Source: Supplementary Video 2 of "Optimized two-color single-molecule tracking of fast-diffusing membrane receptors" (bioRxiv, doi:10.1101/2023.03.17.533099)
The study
The authors examine how parts of a TIRF microscopy setup, including cover glass, immersion oil, medium and dyes, affect signal-to-noise ratio and photobleaching when single receptors labelled with small organic dyes are tracked in living cells.

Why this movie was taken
It is the tracking analysis of one channel of a simultaneous two-color recording. Living SK-N-BE(2) human neuroblastoma cells carry S6-tagged p75NTR receptors, labelled one dye per receptor with a mix of Atto 488 and Atto 565. They were grown on standard D263M cover glass. Only the Atto 488 channel is shown, in grayscale, as a single panel; a mask blackens everything outside the cell area. Green lines are trajectories reconstructed with u-track software; green circles presumably mark detected spots (not explained in the caption). The number at top left is the frame number, 1 to 250. Frame time 56 ms (40 ms integration), about 14 s in total. Camera pixel 0.16 µm; the caption gives a 5 µm scale bar, not visible in the frames seen.

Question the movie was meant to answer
Can single p75NTR receptors be detected and followed in the Atto 488 channel on this glass, and how do they move?

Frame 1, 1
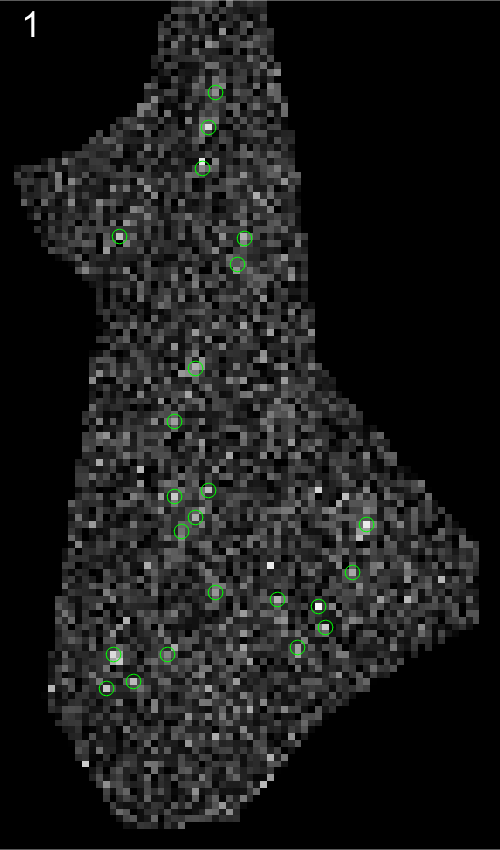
P75NTR is a single-pass neurotrophin receptor of the TNF-receptor family, which in neural cells binds neurotrophins and their precursors and, with partners such as Trk receptors or sortilin, influences survival, growth and death. In other studies such receptors diffuse within the plasma membrane, and encounters with partners, the cortical cytoskeleton or endocytic structures can slow or confine them. Here each labelled receptor carries one dye on its S6 tag, and TIRF illuminates mainly the membrane against the glass. The recording asks whether a single Atto 488 molecule outshines the background long enough to report its receptor's path before bleaching.

At the start, labelled receptors are sparse on this neuroblastoma cell's adherent membrane: 23 circled detections are scattered over roughly 110 µm², about 0.2 per µm². That spacing favours following individuals, although neighbours within a micrometre could be confused. It undercounts p75NTR, since Atto 565-labelled and unlabelled receptors are invisible here. Some detections stand out clearly, while others barely exceed the grainy background, and some bright pixels are uncircled, so detection is near the noise limit. Local groupings are probably chance; one frame cannot show association. With no trajectories yet, mobility is unknown.

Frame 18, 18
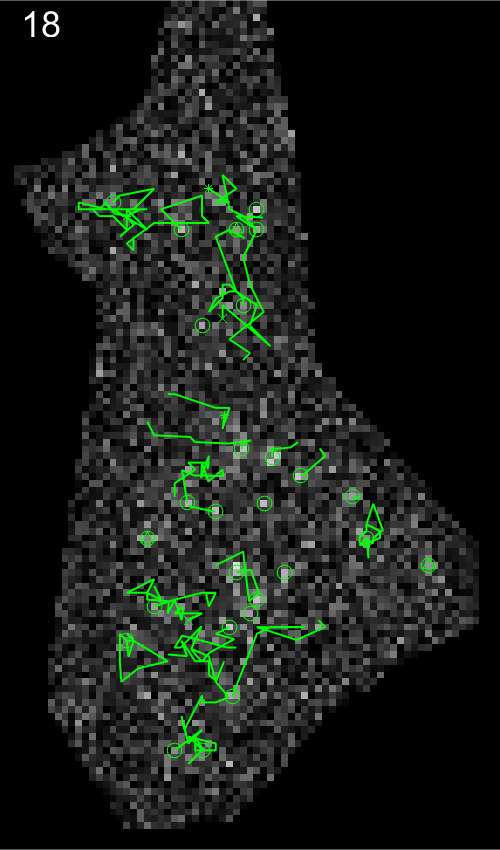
Over about 0.95 s, p75NTR appears mobile in the membrane: many reconstructed paths turn back and forth, as expected if receptors are jostled by thermal motion in the lipid bilayer rather than carried in one direction. The spread is uneven. In the right-hand lobe, a receptor remains within roughly 0.5 by 1.2 µm, near the bright detection present at the start, while paths in the mid-body and upper cell extend 2–3 µm. Transient trapping by cortical actin or binding partners could explain the compact path, but so could chance in so short a record.

The longest straight links, some over 1 µm, are suspect: weak signal may make the software join different receptors or noise peaks, exaggerating mobility. Several paths also disappear while new detections arise, leaving about two dozen circles. Bleaching, blinking and missed detection could all end paths, so continued detection does not mean the same dyes have survived.

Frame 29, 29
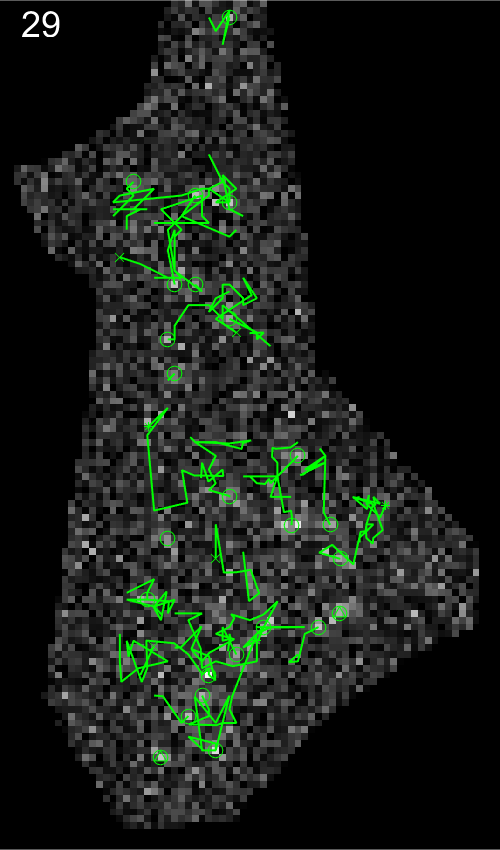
P75NTR continues to move in the membrane, and it moves fast. Mean squared displacement along the paths so far grows in proportion to time, at a rate equivalent to about 0.6 µm²/s, above the 0.001–0.47 µm²/s range reported for receptor tyrosine kinases (PMC5586345). The software's limited search distance could bias that figure. In the right-hand lobe, the strongest candidate for a trapped receptor now looks less trapped: two labelled receptors probably share the compact zone for a time, about 0.6 µm apart, and one reconstructed path then reaches roughly 1 µm toward the cell body. Escape from a short-lived actin corral or weak binding site would fit, but the software could have swapped these neighbours' identities.

Some of the longest straight links now have a clearer origin. Paths go undetected for four or five frames, then resume about 1.3 µm away between body and lobe and 1.7 µm away in the mid-body. At the measured rate a receptor would typically cover about 0.9 µm in that time, so such jumps are possible but uncommon, and false joining across missed detections remains likely. About 25 circles remain, so there is no net loss of detections yet, although noise peaks could be replacing bleached dyes.

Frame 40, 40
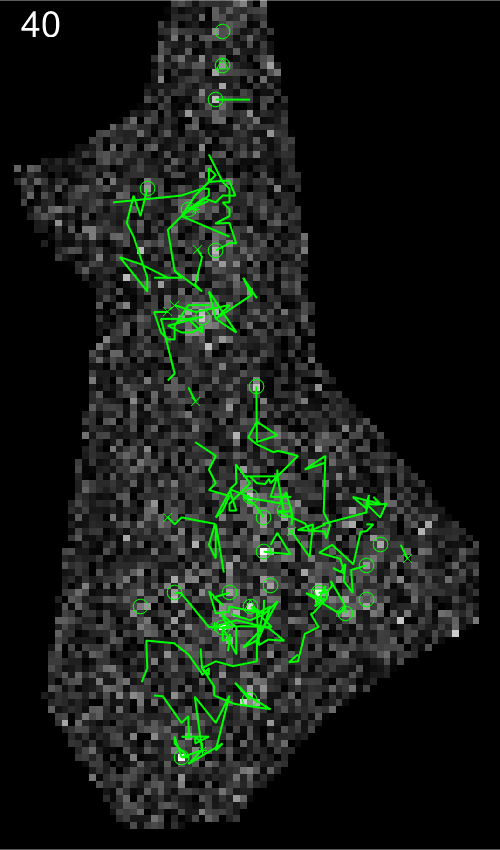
Labelled p75NTR keeps wandering without a shared direction, and over these 0.6 s its paths pile up in two patches about 1–1.5 µm across: one in the upper cell, where a bright signal lingers for several frames, the other in the lower body. The lower patch holds two or more detections at once, so its dense tangle probably comes from neighbours overlapping and being swapped, not from one trapped receptor. The upper patch could reflect brief slowing by cortical actin or a partner, but staying this local for about 0.3 s is also compatible with ordinary diffusion.

The right-lobe trap weakens further as evidence. Its remaining path jumps about 1 µm toward the cell body, onto a neighbour's track, so either the receptor escaped or identities were exchanged.

Several lower-left paths end, yet about two dozen detections remain. Several are new circles without any path, as expected if noise or newly detected receptors replace bleached or missed dyes. A steady count therefore does not show dye survival.

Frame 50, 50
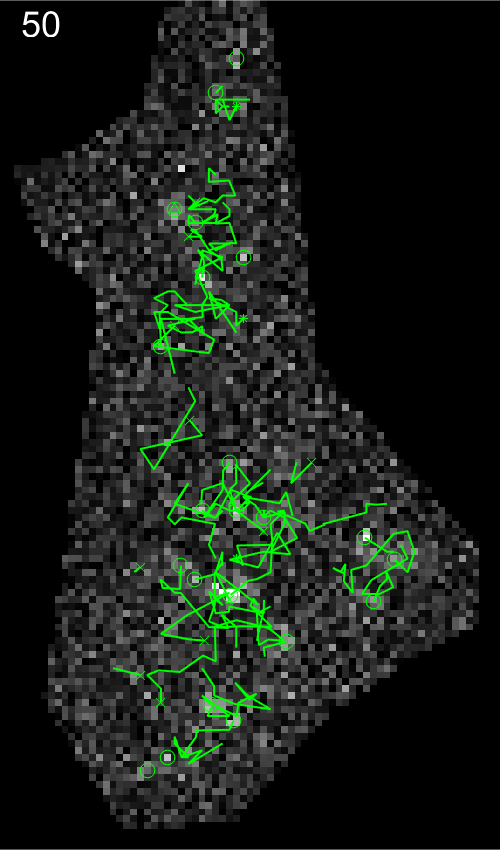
P75NTR continues to explore the membrane without a shared direction, and the patches look less like separate compartments. Over this 0.56 s, paths bridge the gap between the mid-body and the lower patch. In the upper cell, the compact tangle opens downward as its detection ends about 1 µm from where the bright signal had lingered. This favours ordinary diffusion or brief slowing over lasting actin confinement, provided the links are right.

In the lower patch, bright detections come within about half a micrometre of each other at the end. Two receptors may be meeting, but random crossing is enough to explain one frame, and the blur limit prevents calling it a dimer. In the right lobe, a path curls through a zone over 1.5 µm across, so the earlier tight trap has not persisted.

A lone path above the mid-body vanishes briefly, then resumes nearly 2 µm away, another probable false join. About 22 circles remain, showing no clear bleaching loss.

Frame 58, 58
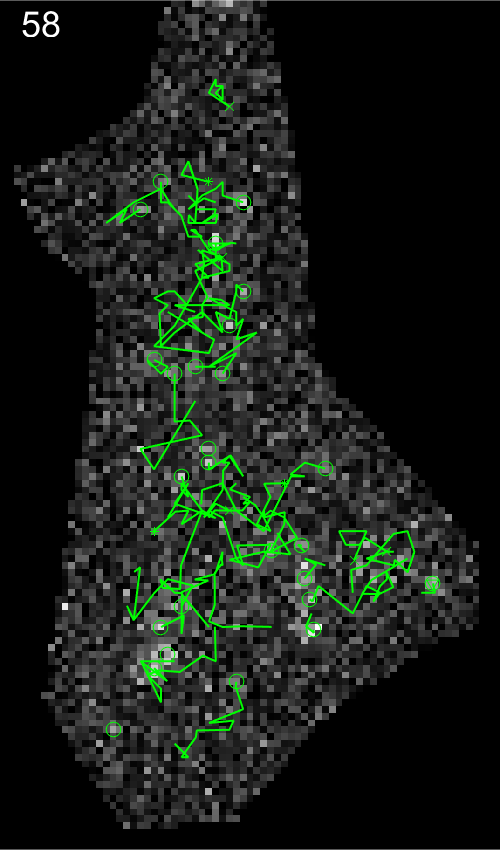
Labelled p75NTR keeps wandering without a shared direction, and over this 0.45 s the lower-body encounter breaks up. A bright signal lingers there for about four frames, then falls to the surrounding level, and by the end the nearest detections lie about a micrometre away, toward the lower-left membrane. That fits a chance crossing or brief contact better than a lasting pair, though one dye going dark would also end it. The thinning of the tangle adds nothing to this, because each drawn path is a trail covering only about the last 1.1 s and vanishes when its track ends.

The right-lobe zone has largely emptied. One path goes undetected briefly, then resumes about 1 µm away, where three or four detections now line the region between lobe and body. A receptor may have left, but with so many neighbours a false join is just as likely. The compact path at the lobe's outer edge is too new to call trapped.

Another path reaches the base of the upper-left protrusion, so receptors probably move there too. About two dozen circles remain, still no net loss, with several paths replaced.

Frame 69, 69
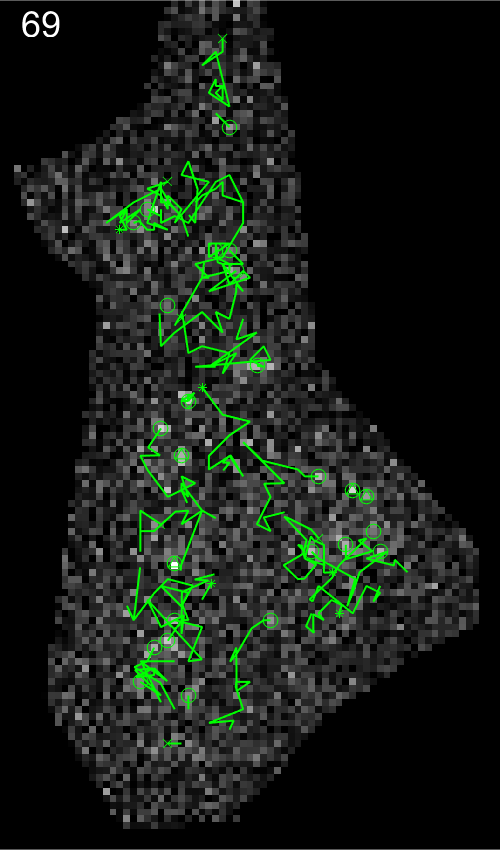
One labelled p75NTR may be slowing in the lower-left membrane while others keep wandering. Over these 0.6 s, a bright signal there returns repeatedly to within about 0.5 µm, with a short detection gap. That qualifies my earlier note: the encounter may have ended, but the site did not empty. A weak partner, cortical actin or an endocytic structure could hold a receptor there, though three or four close detections leave room for swapped identities.

Between lobe and body, bright signals merge briefly into one patch, and about 0.1 s later the nearest detections lie roughly a micrometre apart. Random crossing within the blur limit explains this better than a stable dimer. The compact path at the lobe's outer edge is gone, so it shows no lasting trap.

Denser paths and a transient bright signal at the base of the upper-left protrusion strengthen the case that receptors move there. With about 23 circles, detections show no net loss.

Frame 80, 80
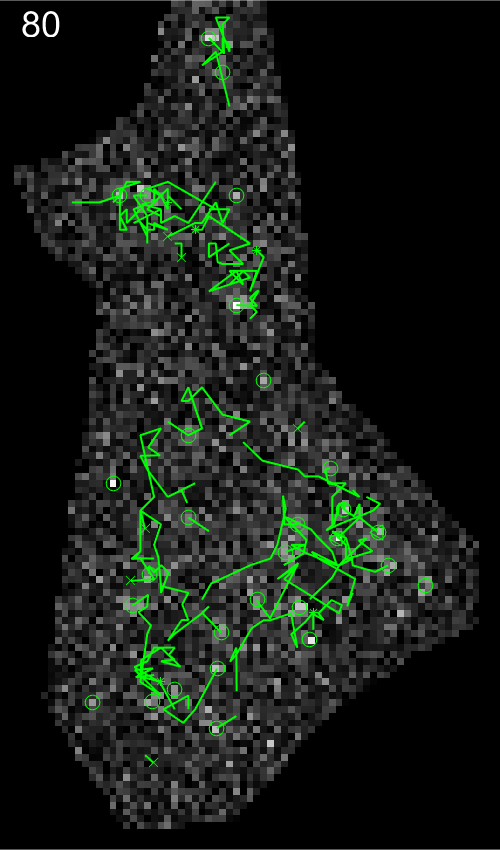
Labelled p75NTR now gives its most direct sign of movement between protrusion and cell body. A receptor first detected out in the upper-left protrusion, where neighbours are few, shifts about 1 µm toward its base in roughly half a second. Short steps make this linkage more credible than the long joins, although its final stretch enters a crowded tangle. One inward excursion fits diffusion and does not establish directed transport.

The lower-left slowing looks temporary: detections return near the site at first, then its path extends about 1 µm away and jumps some 1.4 µm back up, so release or swapped identities are both possible. Between lobe and body, bright signals crowd together for several frames, then detections spread into the lobe, again favouring crossing over stable pairing.

Paths now separate into upper and lower groups because connecting tracks were dropped, which does not reveal a membrane barrier. New links over 1.5 µm joining body and lobe remain doubtful. About 28 circles show no bleaching loss, but several are new.

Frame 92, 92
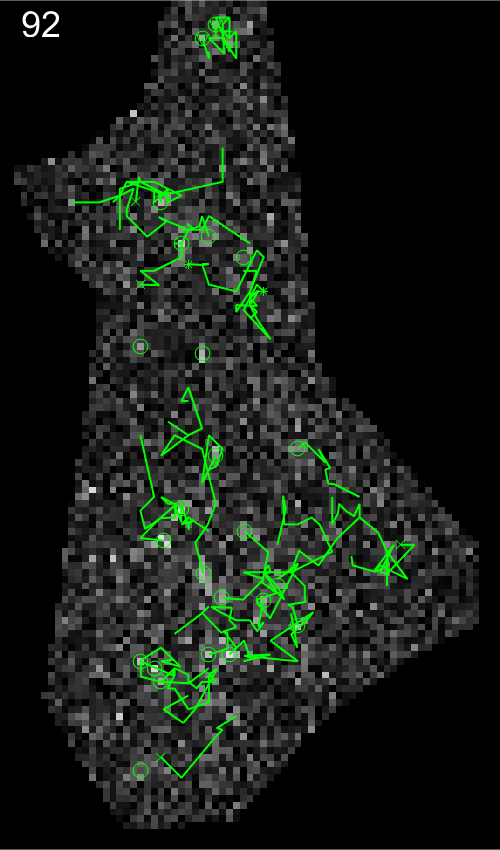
Labelled p75NTR keeps wandering without a shared direction, and the lower-left site is now a weak candidate for trapping. The spot occupied earlier has a detection in only about a third of the frames of this interval, no more than a typical spot in the cell interior. A short run of bright detections, about 0.35 s long, instead lies roughly half a micrometre farther into the cell, and the interval ends with three detections within about 0.7 µm back at the old spot. Receptors drifting through the area explain this at least as well as cortical actin or a partner holding one of them, and spacing near the blur limit leaves their number uncertain.

A compact path about 1 µm across also persists at the top of the cell. It borders the imaged area, where receptors that leave cannot be followed, so confinement is uncertain.

Detections, one of them bright, appear in the gap between the upper and lower path groups, supporting the absence of a membrane barrier. The lobe loses most of its detections. Links well over a micrometre in the mid-body remain doubtful. About 25 circles is within the earlier fluctuation.

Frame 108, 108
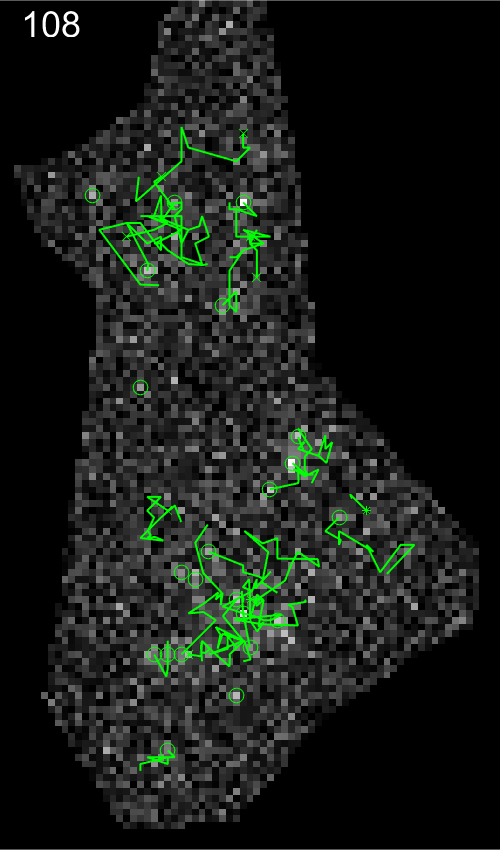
Labelled p75NTR still wanders without a shared direction, but a new candidate for slowing appears where the upper body meets the right lobe. From about halfway through this 0.9 s, a bright signal there stays within roughly 0.4 µm for about 0.45 s. A weak partner, cortical actin or an endocytic structure could hold a receptor, but the signal broadens at times and has one or two close neighbours, so overlapping receptors may contribute.

The lower-left site now looks less like a trap: its looping paths end, detections scatter, then three new ones line up nearby within about 0.7 µm. Turnover of different receptors, or noise, fits better than one held receptor.

Near the cell's lower end, a path with few neighbours shifts only about 0.8 µm over the interval. Its isolation makes its identity more credible, and that displacement fits ordinary diffusion. The compact path at the top ended early. About 22 circles remain, within earlier fluctuation.

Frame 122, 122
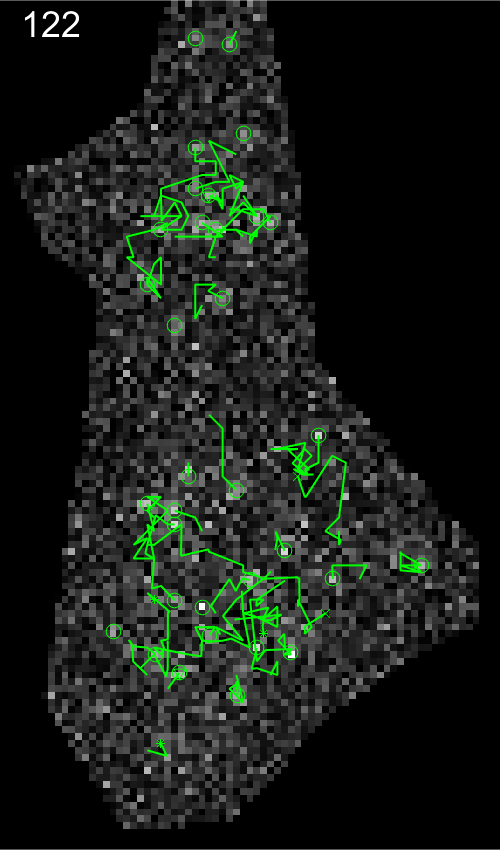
Labelled p75NTR remains mobile, and the slowing site between upper body and right lobe becomes ambiguous. Its bright signal drops within about 0.1 s, yet detections keep returning to within about a micrometre over this 0.78 s. One long-held receptor is therefore unlikely; repeated brief slowing by cortical actin or a partner is possible, as is turnover of passing receptors.

Between lobe and body, a bright receptor shifts about 0.4 µm in the final 0.1 s, a step plausible for membrane diffusion. A lobe-tip path stays within about 0.5 µm for several frames, with few neighbours, but is too brief to call trapped.

My earlier confidence in the lower-end path was too high: it is dropped, another appears about a micrometre away, then one returns near the original place, so one receptor's identity is uncertain.

Circles rise to about 32, many newly started. Newly entering or reappearing receptors or noise could explain this, so it does not show that dyes resist bleaching.

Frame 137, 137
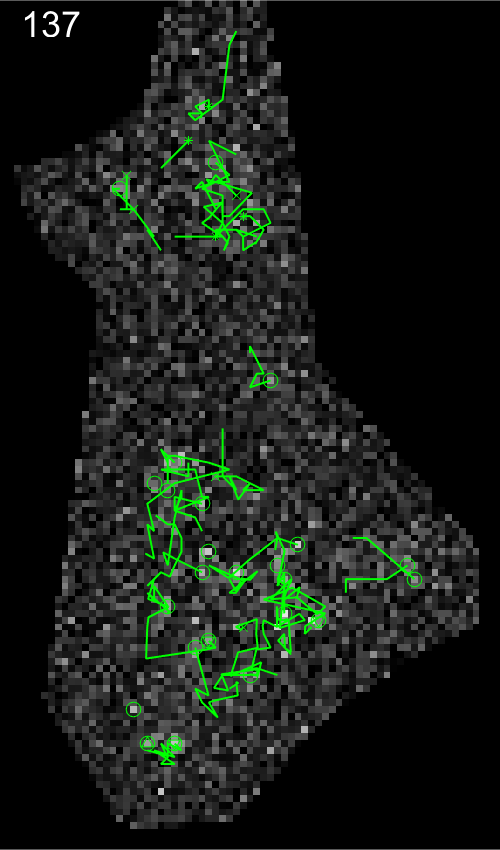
Labelled p75NTR remains mobile, and the slowing site between upper body and right lobe empties: over the first half of this 0.84 s its paths stretch away and are dropped. It therefore looks like brief slowing or chance turnover, not a lasting trap.

The lower end now holds the most persistent compact path. Detections keep returning within about 0.8 µm, so the path I called dropped has largely held. Slow diffusion, or partial confinement by cortical actin or a partner, would fit, but two detections about 0.6 µm apart now leave identity open.

A bright signal at the base of the upper-left protrusion stays within about half a micrometre for roughly 0.3 s, too brief to call trapping. In the sparse gap between the path groups, another path moves about 1 µm, further evidence against a barrier.

The earlier lobe-tip path is gone. Two new ones arrive there through links of a micrometre or more, probably false joins. Circles fall to about 25, so the rise to 32 was a fluctuation.

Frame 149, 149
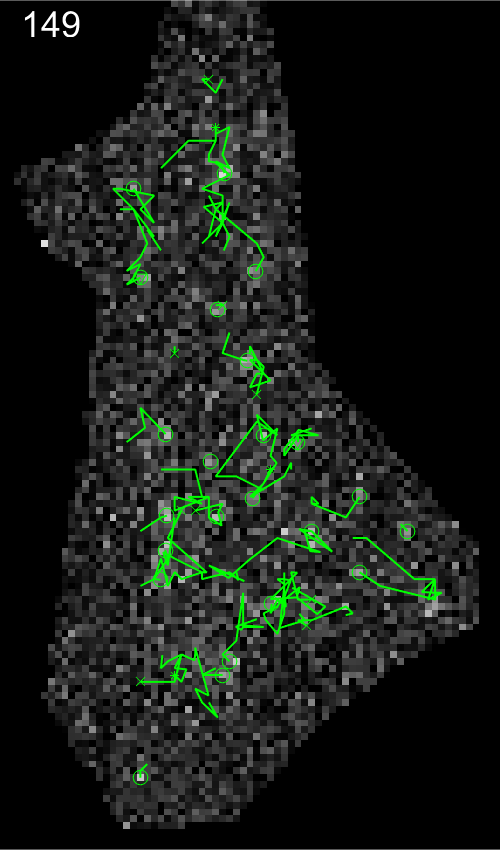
Labelled p75NTR keeps wandering, and over this 0.67 s its paths spread into the sparse zone separating the upper and lower groups. One compact path there stays within about a micrometre, while new ones form just below it. This further weakens the idea of a membrane barrier, although a burst of mostly short-lived detections midway probably includes noise.

My earlier emphasis on persistence at the lower end was too strong: that path is dropped almost at once, and a new one starts about 1 µm away. Slow movement through missed detections is possible, but so is a different receptor.

In the upper body, a bright signal recurs within roughly half a micrometre, perhaps because a receptor slows at cortical actin or a partner; crowded neighbours make turnover equally plausible. From the protrusion's base, detections extend about 2 µm along the cell margin, but long zigzag links make one receptor's journey doubtful. About 23 circles remain, no net loss.

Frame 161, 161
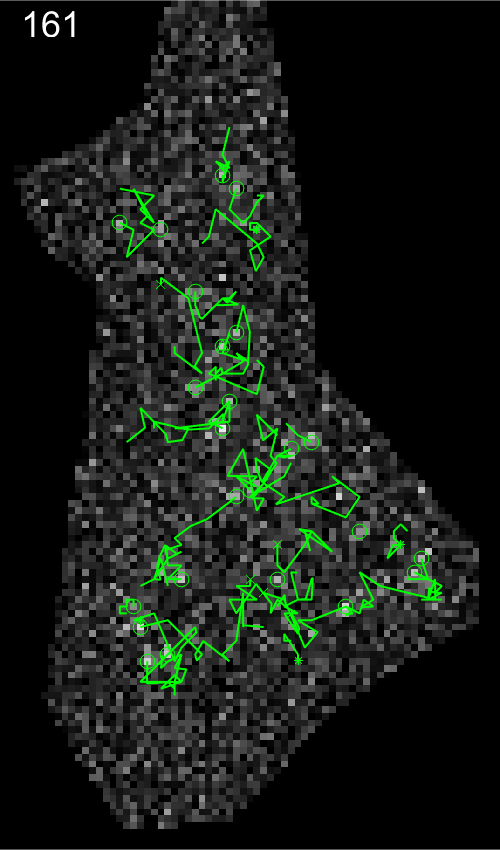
Labelled p75NTR keeps diffusing, and the formerly sparse zone between the upper and lower path groups is now well explored. Over this 0.67 s, detections there lie within about a micrometre of one another, further evidence against a membrane barrier.

That zone also gives a clearer candidate for brief slowing. A receptor with few neighbours stays within about 0.5 µm for roughly 0.45 s, brightens partway through, then its path extends nearly a micrometre away. Weak binding or cortical actin could hold it briefly, but so could chance; the brightening may be a second receptor or noise.

A lower-left signal barely moves for about 0.2 s before detections scatter into a crowded group, and detections keep recurring at the lobe tip, where turnover is as likely as confinement. The lower end has only short-lived detections and is empty by the close, so it holds no lasting trap.

A path from the lower left resumes in the mid-body tangle after a gap, plausibly by diffusion, though identity is uncertain. About 24 circles remain, with no net loss.

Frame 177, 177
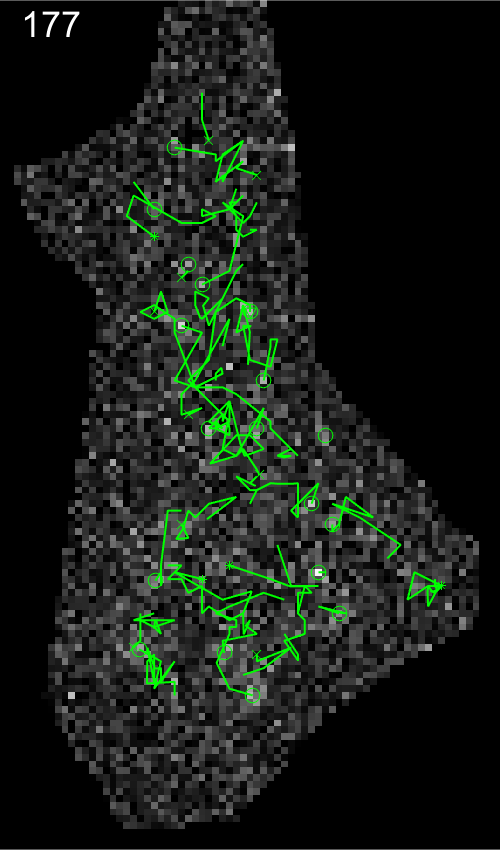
Labelled p75NTR remains mobile, but the lobe tip gives the clearest sign yet of slowing. One path there has lasted about 1.3 s within roughly 0.8 µm, with a detection in almost every frame, before none is circled at the close. A receptor diffusing freely at the earlier rate of about 0.6 µm²/s would typically spread about 1.8 µm in that time. Weak binding or cortical actin could slow it, but the cell edge also limits its spread, and two close neighbours at the outset leave turnover possible. Near the lobe's lower margin, detections also return to within about 0.35 µm for seven frames in a row, too briefly to call trapping.

In the lower body, detections with few neighbours stay within about 0.7 µm for roughly 0.6 s, with a gap. That fits slow diffusion, but the long link tying them to the mid-body tangle is doubtful. Between lobe and body, a bright cluster dims within 0.1 s and detections soon return nearby, so blinking or turnover fits better than stable pairing.

Paths now run almost continuously from upper cell to mid-body, again arguing against a barrier, although a late link of over a micrometre is suspect. Only about 19 circles remain, a possible first sign of bleaching or just fluctuation.

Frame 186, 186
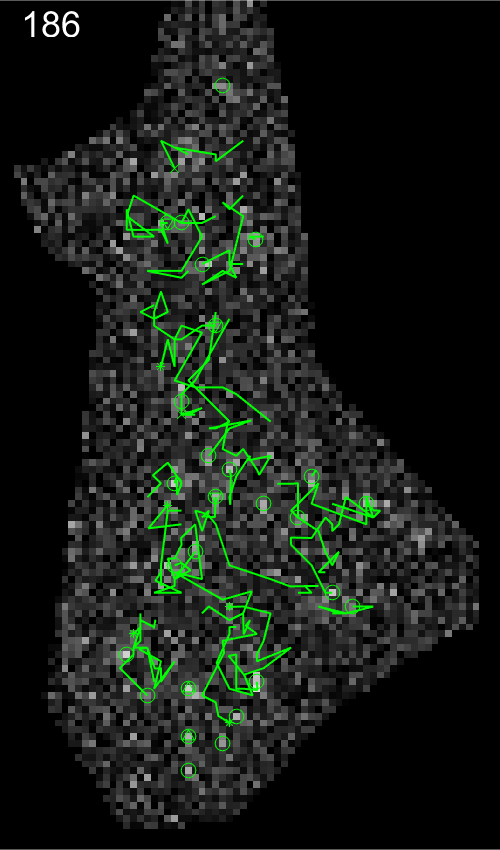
Labelled p75NTR keeps wandering without a shared direction. The clearest case lies between body and lobe: over about 0.3 s a path moves roughly 1 µm toward the body in short steps, then turns back toward the lobe. Such a reversal fits diffusion rather than directed transport, although bright neighbours leave room for swapped identities.

Two places now hold receptors more locally. At the upper-left protrusion's base, detections loop within about a micrometre for most of this 0.5 s, and in the left lower body a newly started path stays within about 0.8 µm for roughly 0.35 s. Weak binding or cortical actin could slow them, but ordinary diffusion also fits, and near the protrusion several detections suggest turnover.

The lobe tip was not finished when it emptied: detections resume briefly before its path is dropped. Circles rebound to about 27, so the earlier dip to 18 was probably fluctuation rather than bleaching. Several of these appear together near the lower end in the last frame, however, and may be noise.

